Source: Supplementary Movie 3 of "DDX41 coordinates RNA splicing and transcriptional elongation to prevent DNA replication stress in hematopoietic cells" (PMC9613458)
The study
DDX41 is a DEAD-box RNA helicase, mainly nuclear, whose gene is mutated in some myeloid malignancies. The authors lower or inhibit DDX41 in several cultured human cell lines and in mouse blood progenitors, and examine RNA processing, DNA replication and the cell cycle.

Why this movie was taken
It is one of three time-lapse movies used to follow cell cycle progression in living cells. The cells are U2OS (a human cell line) stably expressing GFP-tagged histone H2B (green), which marks chromatin. They were transfected with siDDX41#2, one of two siRNAs against DDX41; the companion movies show siControl (movie 1) and siDDX41#1 (movie 2). Single panel, GFP fluorescence only. The paper gives 20 frames as 200 min, i.e. 10 min per frame; the file appears to show each image about twice (601 frames). No clock or scale bar is visible in the frames supplied, and the time of the first frame after transfection is not known.

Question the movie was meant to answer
How do chromatin and nuclei look and behave over time, including through cell division, in cells treated with siRNA against DDX41?

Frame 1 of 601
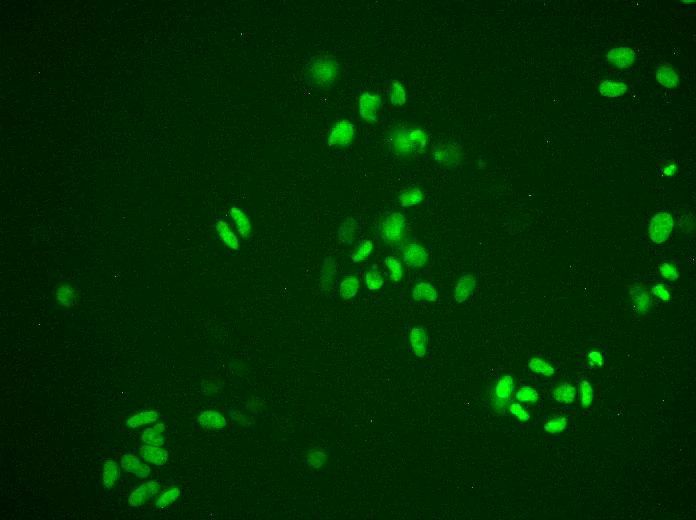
These are U2OS osteosarcoma cells, and the H2B-GFP built into their nucleosomes makes each nucleus a readout of its chromatin. In interphase, decondensed chromatin fills a smooth oval nucleus. At mitosis it condenses, aligns as a plate and separates into two compact masses that re-expand as daughter nuclei. If replication is incomplete or damaged, checkpoints can prolong G2 or mitosis, and cells that divide anyway may show lagging chromatin, bridges, micronuclei or misshapen nuclei. The siRNA should be depleting DDX41, a mainly nuclear helicase, so the movie asks whether its loss disturbs this cycle; the knockdown itself is not visible here.

At the start nearly all cells are in interphase, with diffuse H2B and no unmistakable metaphase plate or anaphase pair. They sit in loose groups, probably small colonies, and one isolated pair of elongated, parallel nuclei looks like sisters from a recent division. Several nuclei are already notched, kidney-shaped or lobed, and a few are small, bright and compact, which could mean mitotic, newly divided or dying chromatin. U2OS nuclei are often irregular anyway, so one frame cannot assign these shapes to DDX41 loss. Faint nuclei probably express less H2B-GFP, while the hazy ones are probably rounded or overlying cells out of focus.

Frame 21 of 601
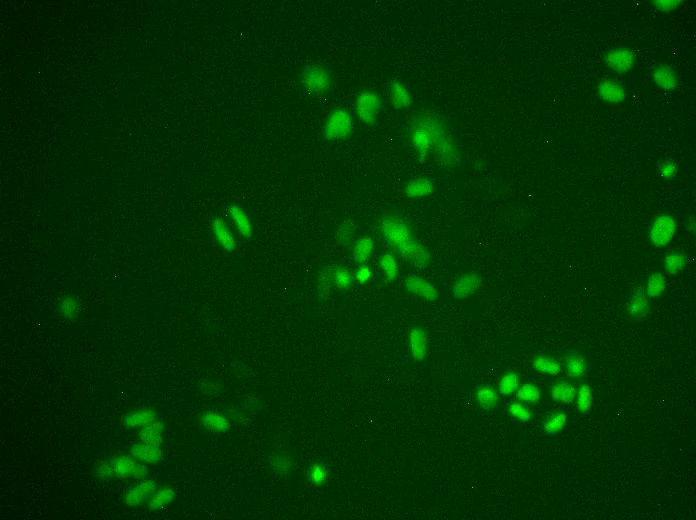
Most cells stay in interphase over this roughly 100 min, but chromatin is compacting in a few and expanding in others. In the central colony, two adjacent nuclei that were diffuse ovals condense almost together, within about 20 min. One then shrinks from a bright, clumpy body into a very compact mass, while its neighbour turns hazier, as if the cell were rounding up. Neither forms a clear plate or separating sisters, so mitotic entry is possible, but the shrinking mass fits apoptotic pyknosis at least as well.

Elsewhere, two of the small, bright nuclei seen at the start enlarge and dim side by side. They are probably newborn sisters decondensing into G1, so at least some of these cells may still complete division. The hooked nucleus near the top stays distorted, with a tapering tail. A compact bright body changes place too quickly for crawling and is probably a detached, rounded cell. None of this yet isolates a DDX41 effect.

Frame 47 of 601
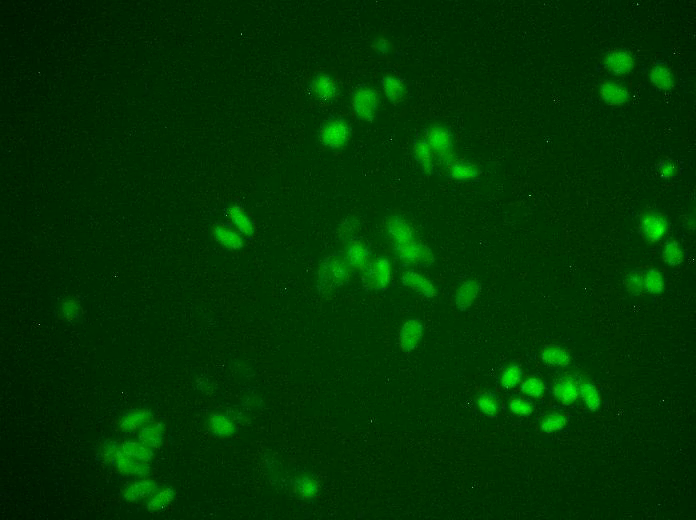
Most cells remain in interphase over this roughly 130 min, but one cell at the right edge now appears to enter mitosis. Its large, smooth nucleus turns coarse and then, within about 20 min, rounds into a bright mass of roughly half the area. About 50 min later it is still condensed and unsplit, which is near the upper end of an ordinary mitosis, so a delay is only starting to be possible.

In the central colony, the very compact mass stays dense for about 45 min, then enlarges and dims next to its neighbour. Irreversible pyknosis is therefore less likely than I suggested. Mitotic exit and decondensation would fit, but I see no plate or separating sisters, and the body blurs while nearby nuclei stay sharp, so a dying cell lifting out of focus also remains possible.

Other changes reflect cell movement and nuclear deformability. One oval nucleus travels quickly to join the hooked nucleus, and the lone nucleus below the central colony becomes indented, then a broader oval. A small compact nucleus at the right edge barely changes, which could mean arrest or death. With no division completed in this interval, a DDX41 effect still cannot be judged.

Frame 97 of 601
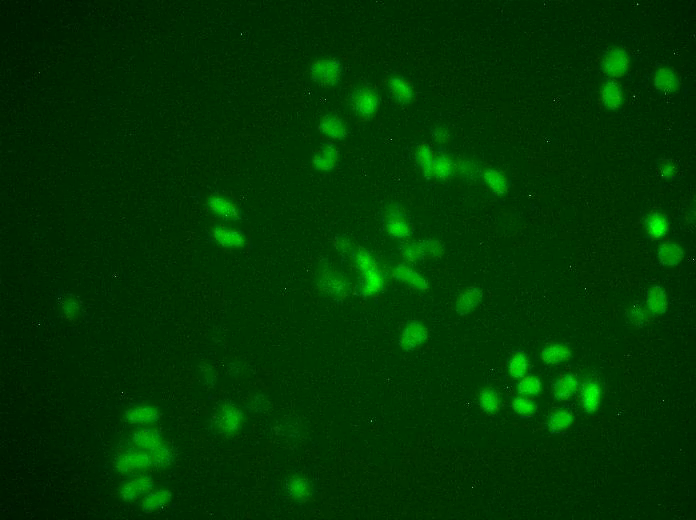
A cell in the upper group completes chromosome segregation, the first clear division in this movie, so treatment with this siRNA has not blocked mitosis in every cell. Its large nucleus rounds up and condenses within about 20 min into a bright bar, probably a metaphase plate seen near edge-on. The plate holds for roughly 30 min, then splits within a single 10 min step into two smaller masses along the perpendicular axis, a normal-looking pace.

The daughters then diverge. The upper one expands into a smooth oval, while the lower stretches, bends and stays deeply notched for the rest of the interval. Its envelope may have reformed around unevenly spread or lagging chromatin, perhaps after under-replicated DNA, but no bridge or micronucleus is resolved, and U2OS cells also make misshapen nuclei untreated.

At the right edge, the chromatin that condensed earlier stays compact throughout, now for about 5 h without splitting, so that cell is either arrested in mitosis or dying. In the central colony, one nucleus condenses into a bar, resolves into two adjoining bright foci for about 20 min, then is a single elongated mass again. Failed segregation would look like this, as would clumping in a rounded cell. A second compact body appears there later without visible sisters.

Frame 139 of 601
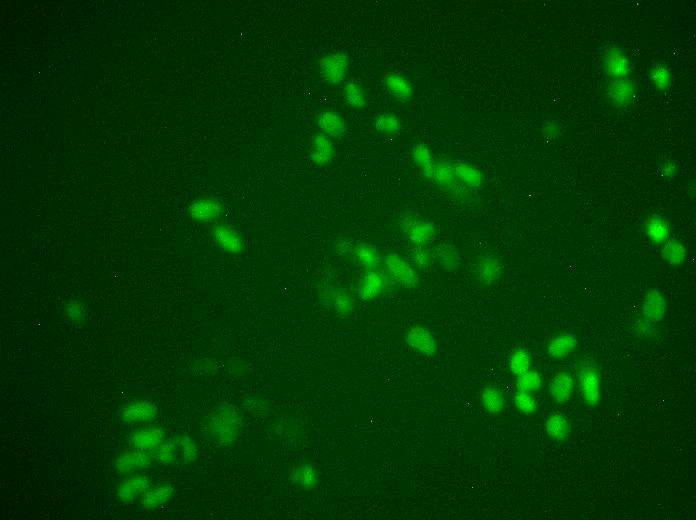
Cells are still entering and completing mitosis over this roughly 210 min, but not all follow a clean course. In the upper group, a large, hazy, rounded nucleus is replaced within about 10 min by two small, compact chromatin masses, which move apart and expand: a second division, with quick segregation and slower G1 decondensation. The notched daughter of the earlier division stays notched, so its shape outlasts early G1.

Beside the central colony, a dim interphase nucleus condenses abruptly into a bright, irregular clump, then turns hazy. Mitotic entry with rounding is likely, though no separated sisters are seen. In the upper-right trio, one nucleus collapses within about 10 min to less than half its area and stays small and bright for about 3 h, which could mean mitotic delay or pyknosis.

In the lower-left group, a nucleus opens into a horseshoe and then a ring-like, lobed form as it emerges from a hazy, rounded state that could have hidden condensed chromosomes. Exit from a faulty mitosis, with the envelope reforming around scattered chromosomes, is therefore plausible, though overlapping nuclei contribute to the blur. Without the control, none is attributable to DDX41 loss.

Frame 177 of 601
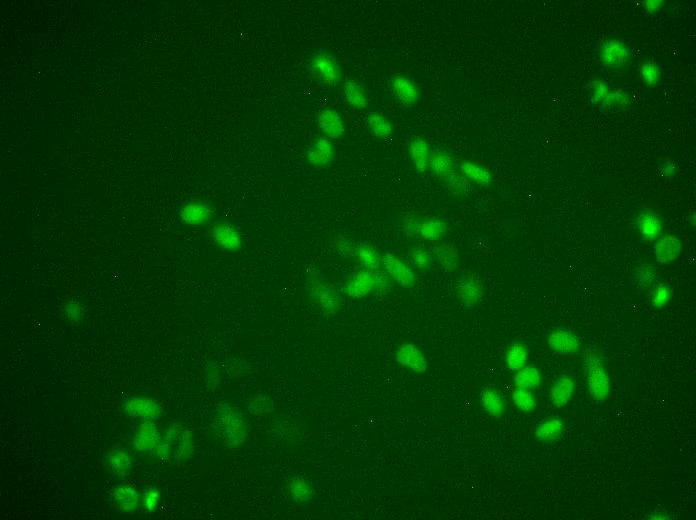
More cells now condense their chromatin than visibly separate it, which suggests that some are delayed in mitosis or dying. Near the right edge, a large, dim nucleus collapses within about 10 min into a small, bright, bar-like body and stays condensed for the remaining 2.5 h without splitting. A metaphase plate held by the spindle checkpoint is possible, since undisturbed plates last only about 30 min in the siControl companion movie, but so abrupt a collapse fits pyknosis too.

In the upper-right trio, one nucleus becomes a clumpy ring and remains so for about 3 h. This fits a chromosome rosette viewed along the spindle axis, or a doughnut-shaped nucleus. Its neighbour stays rounded and hazy, then gathers into a bent, branched mass rather than a straight plate and begins to pull apart along the bend, as chromosomes might on a spindle with more than two poles.

Three lower-left nuclei also become clumpy, ring-like or bar-like late on, and the angular nucleus in the upper group turns hazy, then gathers into a bright band, so new mitotic entry continues. The horseshoe nucleus stays lobed. Replication damage carried into mitosis could underlie these delays, but nothing here reports damage.

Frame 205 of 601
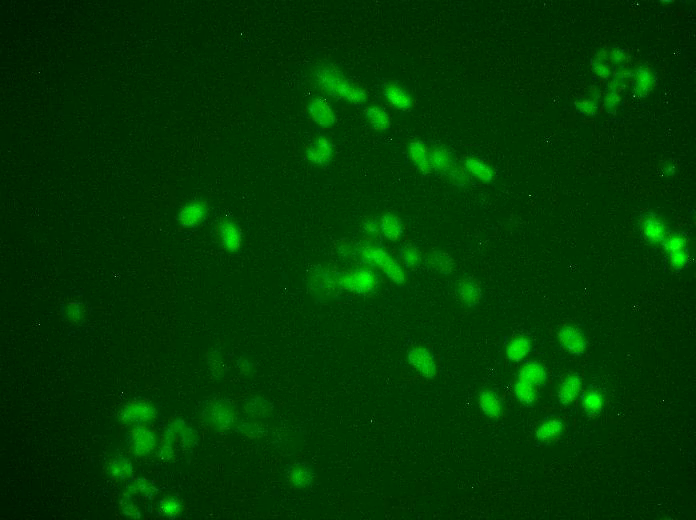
One cell in the upper-right trio now segregates its chromatin in what looks like a multipolar, probably three-way, anaphase. Its bent mass parts within about 20 min into a bar and an arc that move away from each other, and a third, hazier mass appears beyond the arc about 10 min later. A tripolar spindle would produce this, though the third mass lies beside the neighbouring ring and might come from it. The arc then breaks into several pieces, so even the separated chromatin does not form clean daughters. Extra or prematurely split spindle poles are one route to this, and mild replication stress causes such splitting in other human cells (PMC6687892); poles are not labelled here.

The clumpy ring above it, and the one in the lower-left group, instead open into arcs of several dimmer lobes without dividing, the lower one mainly in the last 40 min. Failed segregation or mitotic slippage, with envelopes reforming around scattered chromosomes, would produce such nuclei. Apoptotic fragmentation would too, although the pieces look fairly diffuse. The horseshoe nucleus may have had a similar origin.

At the right edge, the presumed plate rounds into a denser body without dividing, and its large, dim neighbour collapses within about 10 min; pyknosis becomes likelier for both. In the lower-right colony, one oval nucleus collapses equally abruptly to a small round body at the end.

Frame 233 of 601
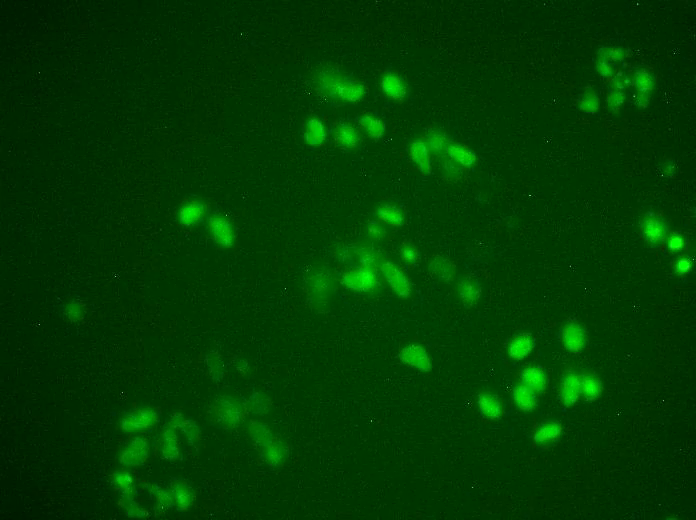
Cells remain in compact or misshapen chromatin states over this roughly 140 min, and none yields a clear pair of daughters. In the lower-right colony, the nucleus that had just collapsed stays a small, round, bright body, still less than a third of its interphase area, pressed against an unchanged oval neighbour. No plate or split follows, so pyknosis is now as likely as a mitotic delay. In the lower-left group, a bright compact nucleus does loosen, into one larger, dimmer body, which mitotic slippage or the respreading of a rounded cell could explain.

In the upper group, the smooth daughter of the first division condenses within about 20 min, roughly 12.5 h after its birth, becomes briefly bar-like, then turns hazier, again without resolved sisters. That is early for a second mitosis in a healthy U2OS cell, so a faulty or premature entry, or simple rounding, should be considered. The arcs of lobes persist without tightening, which favours misshapen, multilobed interphase nuclei over active apoptosis.

At the right edge, the two nuclei that collapsed separately touch, tighten into round beads and drift apart again. They are separate cells rather than sisters, and neither re-expands, so pyknosis seems likelier than mitosis.

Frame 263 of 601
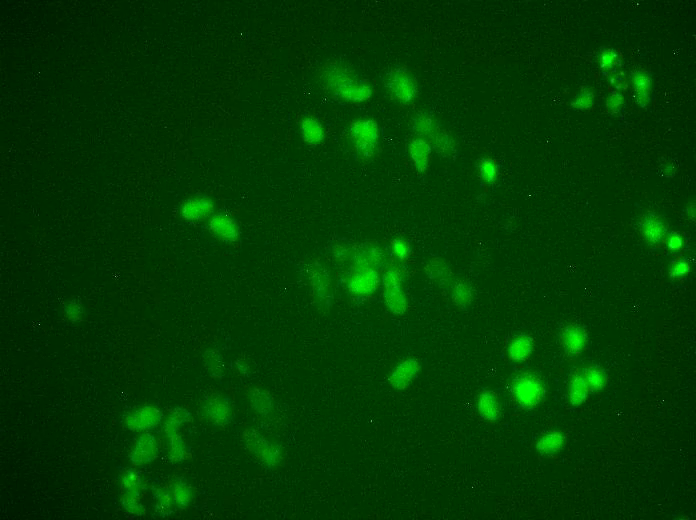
Several more nuclei collapse abruptly over this roughly 150 min, and none yields a resolved daughter pair. At the top of the central colony, an oval nucleus shrinks within about 25 min into a small, bright body that stays compact for the remaining 100 min. Another leaves the edge of the upper group, and a similar dense body appears just beyond it. Fast condensation and rounding fit mitotic entry followed by delay, but such small, displaced bodies also suggest pyknosis in detaching cells.

In the lower-right colony, two touching nuclei become one large, bright mass within about 25 min and remain so for over an hour. A binucleate cell entering mitosis could pool its chromosomes this way, as could one rounded cell overlying another.

In the upper-right trio, one lobed arc gathers rapidly into a bright clump beside small fragments. This weakens my reading of it as a stable interphase nucleus; apoptosis or renewed mitotic entry is now plausible. The lower-left lobed nuclei persist, though the horseshoe looks smoother.

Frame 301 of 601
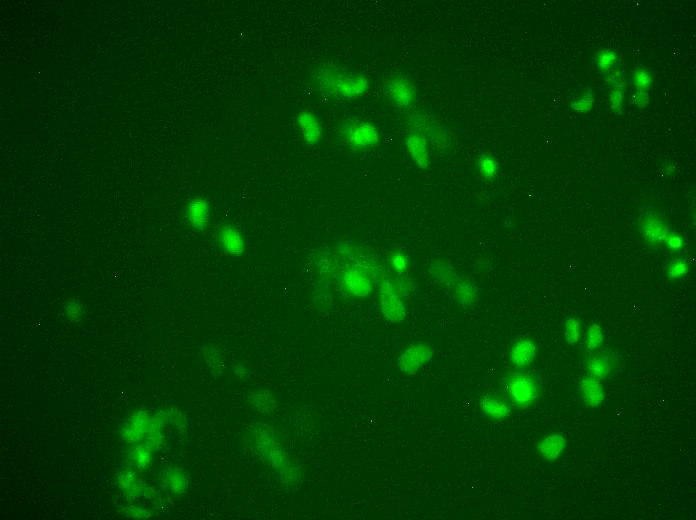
A cell in the lower-right colony completes a clear division, so this late in the movie some siRNA-treated cells can still separate their chromosomes. Its chromatin, already rounded and bright as the interval opens, tightens over about 90 min, then splits within about 20 min into two similar masses. These lengthen, dim and drift slightly apart as they decondense, with no bridge resolved. The cell spent more than 2 h rounded and condensed, against about 30 min from plate to split in the siControl companion movie, so it divided late but did divide.

Its large, bright neighbour does not divide, bringing its compact state to more than 4 h. A prolonged mitotic arrest would fit, but a rounded, dying cell or stacked nuclei would too. The dense bodies beside the central and upper groups also persist, making pyknosis likelier than ordinary mitosis.

In the upper group, two neighbouring nuclei that have come to overlap brighten within about an hour into what looks like one mass, which then shows two touching lobes. These could be failed sisters, but the simpler reading is two rounded cells, one partly above the other. Lower-left and upper-right nuclei remain fragmented or lobed. This mix of successful and stalled cells suggests variable damage or knockdown, but cannot establish either.

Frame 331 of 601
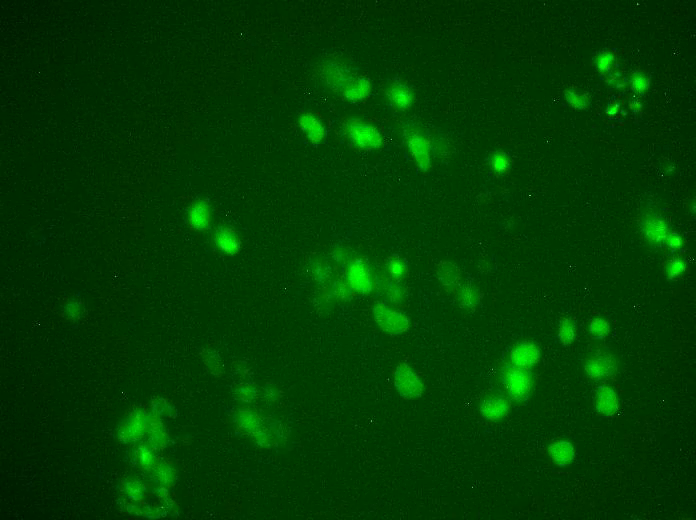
In the upper-right group, a lobed chromatin mass breaks within about 25 min into several small, bright pieces, which stay condensed for the rest of this roughly 150 min. That abrupt, tight fragmentation favours apoptosis there over a stable multilobed interphase nucleus.

In the lower-right colony, the large bright mass that had stayed compact for over 4 h shifts against its upper neighbour and changes abruptly from round to slightly elongated. It stays nearly as bright and nearly as small, and no sisters separate, so this is more likely a change in how a rounded cell sits, or stacked nuclei sliding, than exit from mitosis. The two daughters nearby remain separate, small and decondensed, consistent with G1.

The upper group's two-lobed mass spreads and dims a little without its lobes parting, which fits either incomplete segregation or two overlapping cells. Beside the lower-left group, a hazy, elongated chromatin mass, already an oval touching a brighter body, rearranges within about 20 min into several blobs, so overlapping nuclei shifting apart explains it better than fragmentation. The dense body in the central colony has now stayed compact for about 7 h, strengthening pyknosis.

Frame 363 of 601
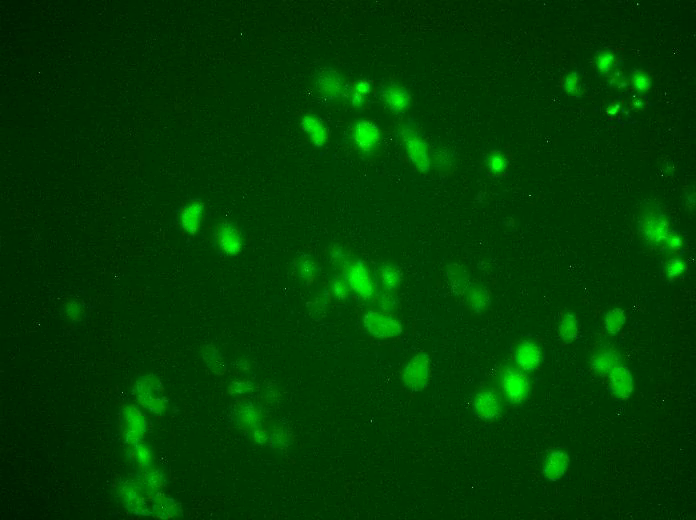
Little new mitosis is evident over this roughly 160 min. Most cells stay in interphase, and the main change is in nuclei that were already abnormal. In the upper group, the crescent-shaped nucleus at the top, already drawn into two lobes, keeps them for about two hours, then shrinks near the end into two small, bright, unequal bodies. That late collapse fits apoptotic fragmentation, though a new mitotic attempt is possible. The two-lobed mass below it, formed by overlapping nuclei, rounds up within about 80 min and stays bright without dividing, so mitotic entry is only one possibility.

The central colony's dense body blurs and dims slightly after more than 7 h but hardly grows, so loss of focus explains it better than decondensation, and pyknosis remains likely.

The lower-left horseshoe is sharply C-shaped again, so that deformity is durable. The upper-right fragments stay condensed, as expected of dead cells. The lone nucleus below the central colony turns and reshapes without condensing, probably because its cell is moving, and the late-born daughters remain in apparent interphase.

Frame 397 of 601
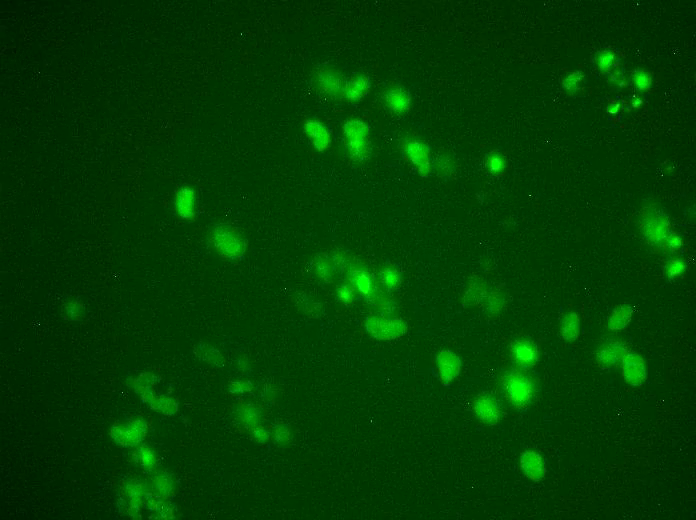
Two chromatin masses in the upper group leave a compact state over this roughly 170 min, but neither gives clearly separated daughters. The small, bright, unequal bodies there enlarge and dim within about 85 min into a touching, two-lobed nucleus, so my apoptosis reading now looks wrong: dying chromatin would not be expected to re-expand. The rounded mass below pinches within about 55 min, then opens into an arched upper lobe joined to or overlapping a lower one. Because this mass arose where two neighbouring nuclei came to overlap, the lobes may simply be those two cells sliding apart again. Mitotic slippage, with envelopes reforming around scattered chromosomes, could still account for the arched, lobed shape of the upper one.

The lower-left horseshoe stretches into a dim, ragged chain of lobes with gaps, and its neighbour becomes C-shaped, suggesting a mechanically weak or discontinuous envelope. In the central colony, one nucleus tightens to a small bright core in the last hour, perhaps mitotic entry or early pyknosis. The lone nucleus below migrates and bends without condensing, so it remains in interphase.

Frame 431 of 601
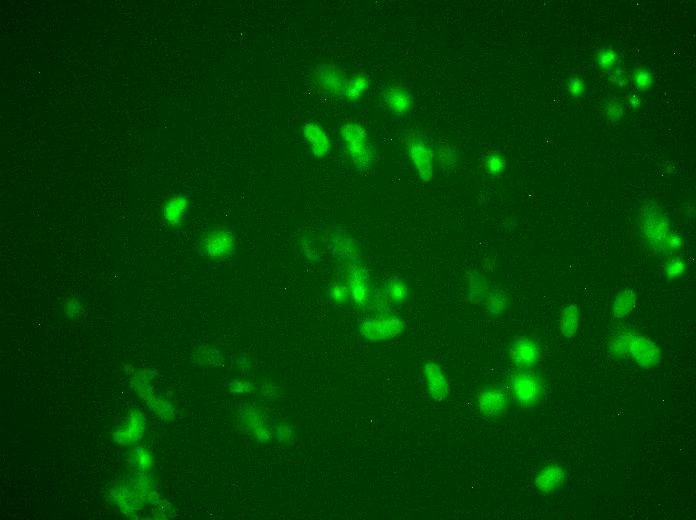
No cell clearly completes a division over this roughly 170 min, and the abrupt chromatin changes again involve nuclei in already abnormal groups. In the upper-right group, an irregular, dim nucleus collapses within about 20 min into a small, round, bright body and stays compact for nearly 2 h. Mitotic arrest could do this, but pyknosis seems likelier given its size and fragmented neighbours. One of those bright fragments blurs and broadens in the same 20 min, then slowly begins to tighten again, so not all of them look condensed throughout; a dead cell shifting out of focus fits this better than decondensation, though partial lysis is possible.

In the central colony, the nucleus that had tightened to a bright core loosens into an elongated body without visible sisters, weakening early pyknosis and fitting slippage or temporary rounding. The bilobed nuclei of the upper group and the lower-left ragged and C-shaped nuclei persist, so these deformities are durable. The lone nucleus below the central colony bends and turns without condensing, still in apparent interphase.

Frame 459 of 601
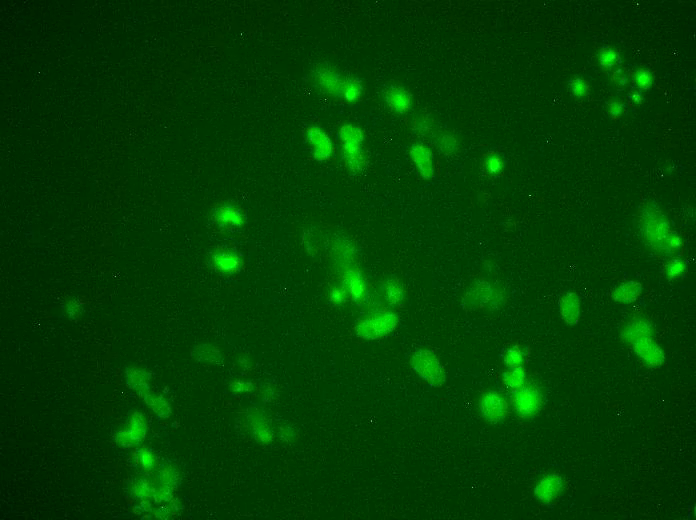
In the lower-right colony, a rounded, bright chromatin mass gives rise to two smaller masses within about 20 min, so another cell is probably segregating its chromosomes. After a further 50 min the pair remains close together and bright, and the upper one has a ragged edge. They may be sisters slow to decondense or imperfectly separated, but apoptotic fragmentation would look similar.

Left of the central colony, the two nuclei of the isolated pair condense and realign together within a single 10 min step, too fast for ordinary crawling, so both cells have probably rounded up and lost attachment. They face each other like late-mitotic sisters, but they were already two separate nuclei beforehand, so this is not one cell dividing. They stay compact and equally spaced for about 2 h, which fits two cells dying or rounding in step better than anaphase.

In the upper-right group, the dimmed fragment becomes compact and bright again, so focus drift explains it better than lysis. The lobed and ragged nuclei of the upper and lower-left groups persist, while the lone nucleus broadens, still in interphase.

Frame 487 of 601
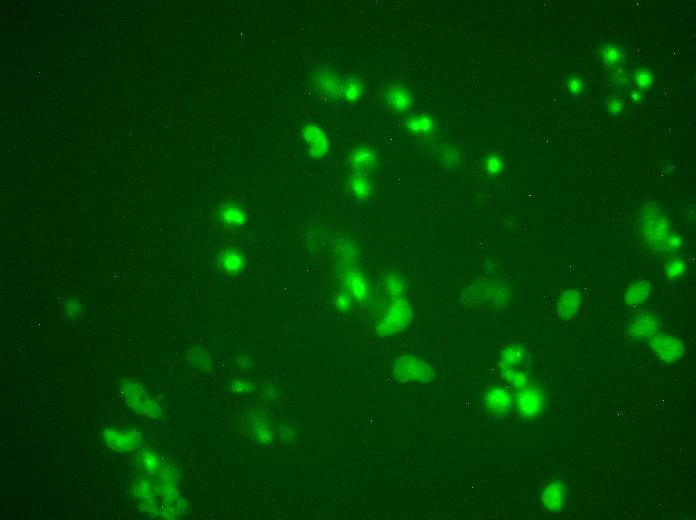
Two places in the upper group show abrupt condensation over this roughly 140 min. An oval nucleus collapses within about 25 min into a small, bright body beside its rounded neighbour, stays compact for over an hour, then becomes two touching lobes. Mitotic entry followed by slow segregation is plausible, but apoptotic budding is not excluded. The mass with the arched upper part holds its shape until the last 25 min, then becomes two separate, compact bodies within one 10 min step. That is too fast for crawling and fits rounding of the two cells that had overlapped there, with renewed condensation or apoptosis.

In the lower-right colony, the presumed sisters open progressively into an arc of small lobes and fragments, so clean segregation now looks wrong; severe missegregation or apoptotic fragmentation fits better. The facing pair left of the central colony stays compact beyond 4 h and its lower member rounds further, as expected of dying cells. The lower-left C-shaped nucleus partly straightens and the lone nucleus indents, both without condensing, as expected of deformable interphase nuclei.

